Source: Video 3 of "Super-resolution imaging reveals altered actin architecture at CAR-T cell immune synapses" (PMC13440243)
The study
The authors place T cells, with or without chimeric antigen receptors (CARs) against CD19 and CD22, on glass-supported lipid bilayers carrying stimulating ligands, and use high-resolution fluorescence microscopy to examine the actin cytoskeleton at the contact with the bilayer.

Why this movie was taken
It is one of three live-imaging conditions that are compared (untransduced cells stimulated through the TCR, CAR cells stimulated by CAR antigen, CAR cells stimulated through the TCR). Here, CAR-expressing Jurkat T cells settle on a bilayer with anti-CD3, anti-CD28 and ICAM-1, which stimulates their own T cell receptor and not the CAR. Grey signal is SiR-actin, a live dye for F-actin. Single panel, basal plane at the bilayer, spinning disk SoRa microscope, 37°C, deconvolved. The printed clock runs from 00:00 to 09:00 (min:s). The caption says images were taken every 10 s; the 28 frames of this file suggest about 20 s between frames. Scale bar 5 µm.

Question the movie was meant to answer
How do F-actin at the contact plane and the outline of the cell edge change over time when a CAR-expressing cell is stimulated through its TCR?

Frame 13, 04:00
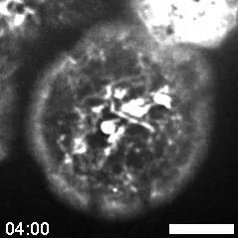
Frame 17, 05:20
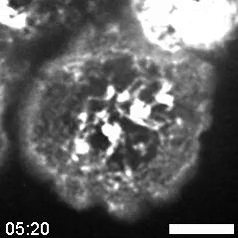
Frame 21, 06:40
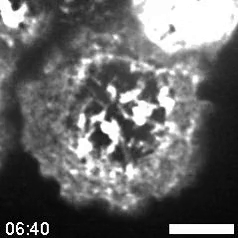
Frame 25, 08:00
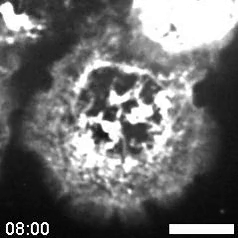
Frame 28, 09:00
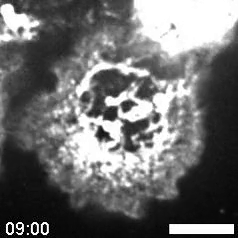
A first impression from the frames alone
Straight strands meet at a nearly stationary central hub, and a small actin-poor pore later opens at almost the same spot. Seen: from 03:20 to 06:40 thin straight strands meet at one node close to the middle of the footprint. These are the oblique strand, a short vertical strand, a sharp-cornered strand to the left (04:20-05:20), and fine lines toward the upper left at 06:20-06:40. The node shifts by well under 1 µm while the clusters around it fuse and the strands change. From about 07:00 a compact pore, roughly 1 µm across, sits at nearly the same place and lasts to 09:00. Established: T cells move the centrosome to the synapse, centrosomes can organise actin, and local actin loss has been linked to centrosome docking. Inference: the hub could be actin around a docking centrosome, and its change to a pore could mark local actin clearance. A chance meeting of tensed cables between clusters could look the same.

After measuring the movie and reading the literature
Actin strands shift around a partly dark gap
In one T cell, thin actin strands meet near the middle of the contact for about two minutes and then separate, and the small dark hole seen later beside that point was already partly dark before it was walled in, so nothing here calls for a special hub.

The centrosome idea cannot be tested: no movie labels the centrosome or microtubules. What can be tested is whether strands share one lasting hub, and whether a hole opens at it. This is one cell, one node and one gap.

When a T cell settles on a stimulating surface, its contact centre becomes a sparse network of actin clumps, strands and dark gaps. Here, from 03:20 to about 05:00, an oblique and a short vertical strand meet near the middle. Signal at that point is 134-176 in frames 11-16 and falls to 58 by frame 20 while the image brightens. The nearest junction is then 0.6-0.9 µm away, and the later fine lines meet further left. So the hub is two or more successive crossings. Automated linking did not hold the first node beyond three frames.

The reader's gap is real, about 1 µm², and centred 0.43-0.62 µm from the node. But such nearness is ordinary: 67% of random central points lie within 0.4 µm of a late gap, and junction sites become dark no more often than random ones (0.20 against 0.28). The other two movies give 0.35 against 0.30 and 0.08 against 0.34. The gap was also not opened from a filled state: about half of it was dark in frames 9-13, strands crossed it in frames 14-17, and it was mostly dark again from frame 18.

Some measurements go the other way. The spot was bright in frames 6-8 and 12-14, so actin was lost and the gap widened. Its surround was already largely walled earlier; only thicker walls are late, and rising display clipping exaggerates them. Late gaps in general were not reliably dark earlier: 5 of 12 here, 9 of 18 and 6 of 13 in the other movies. I therefore claim prior darkness for this gap only.

The likely reading, an inference, is ordinary turnover of a clump-and-strand network: a crossing separates and the space beside it widens as clusters move. In CTLs, low actin precedes centrosome docking, so a gap needs no centrosome to explain it.

The source paper prints this cell's stills and plots its perimeter; clearance, foci and mesh holes are measured in fixed cells. The nearest opened paper describes clearances made and lost by filament displacement in NK and cytolytic T cells. Little is new.

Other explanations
1. Actin around a docking centrosome, then local clearance: about 5%. For: node roughly 1 µm from the footprint centre; gap centroid within 0.43-0.62 µm of the node and containing the node pixel; CTL docking on average at 6 min (PMC4448150). Against: node lost by about 06:00; gap partly dark from about 02:40; other gaps as dark or darker, e.g. (98,136) with floor 26-35; such coincidence is common among random points. Untested, not excluded.

2. Apparent change from display saturation, deconvolution or focus: about 8%. For: central clipping rises 3% to 15%; Richardson-Lucy deconvolution. Against: node loss is a fall in signal while the image brightens; the upper cluster moves in kymographs. It probably sharpens the walls.

3. Self-organised actin star or aster: about 4%. For: strands radiate from a point, as described in HeLa (PMC5316839). Against: few strands, ending on bright clusters.

Remaining 3%: other causes.

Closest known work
Nearest: PMC5835143 (opened, passages), NK and cytolytic T cell synapses: branched fibres and foci, filament displacement giving stochastic appearance and disappearance of clearances, independent of granule position. Same: gaps changing with strand movement. Differs: mainly NK cells, granule-sized clearances peaking at 30-40 min. Left as new: only that one TCR-stimulated CAR Jurkat cell shows a similar rearrangement at 3-9 min.

PMC6917489 (opened, passages): B cell foci with filaments that emanate from and transiently connect foci; structures merge and split. Differs: B cells, most foci under 5 s.

PMC6898998 (opened, passages): ramified actin in Jurkat cells on bilayers. Differs: reports no foci in Jurkat, which sits awkwardly with the bright clumps here; no node or gap followed in the passages read.

PMC4448150 (opened, passages): CTL actin depletion precedes centrosome docking. Differs: broad depletion, labelled centrosome.

PMC5316839 (opened, passages): stars and asters in HeLa.

PMC13371924 (opened, passages): ramified actin in fixed Jurkat.

PMC4802043, PMC8873515 (abstract openings only): centrosomal actin in lymphocytes.

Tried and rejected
One hub from 03:20 to 06:40: not supported after frame 17. Opening of the gap from a fully filled state after 07:00: not supported. Junction sites as preferred gap sites: no excess here (0.20 v 0.28 random) or in Video 2 (0.08 v 0.34), slight in Video 1 (0.35 v 0.30). My own wider claim that late gaps in general pre-exist: not supported (5 of 12, 9 of 18, 6 of 13), so dropped. My earlier claim that the gap only became enclosed late: weakened by the sector measure (0.83-1.0 already in frames 11-21). Fixed-threshold area of the joined dark region (about 7-10 µm² in frames 25-28) does not isolate the gap. Automated linking broke the bright node into tracks of at most 3 frames, which goes against a six-frame node; its lifetime rests on intensity and inspection.

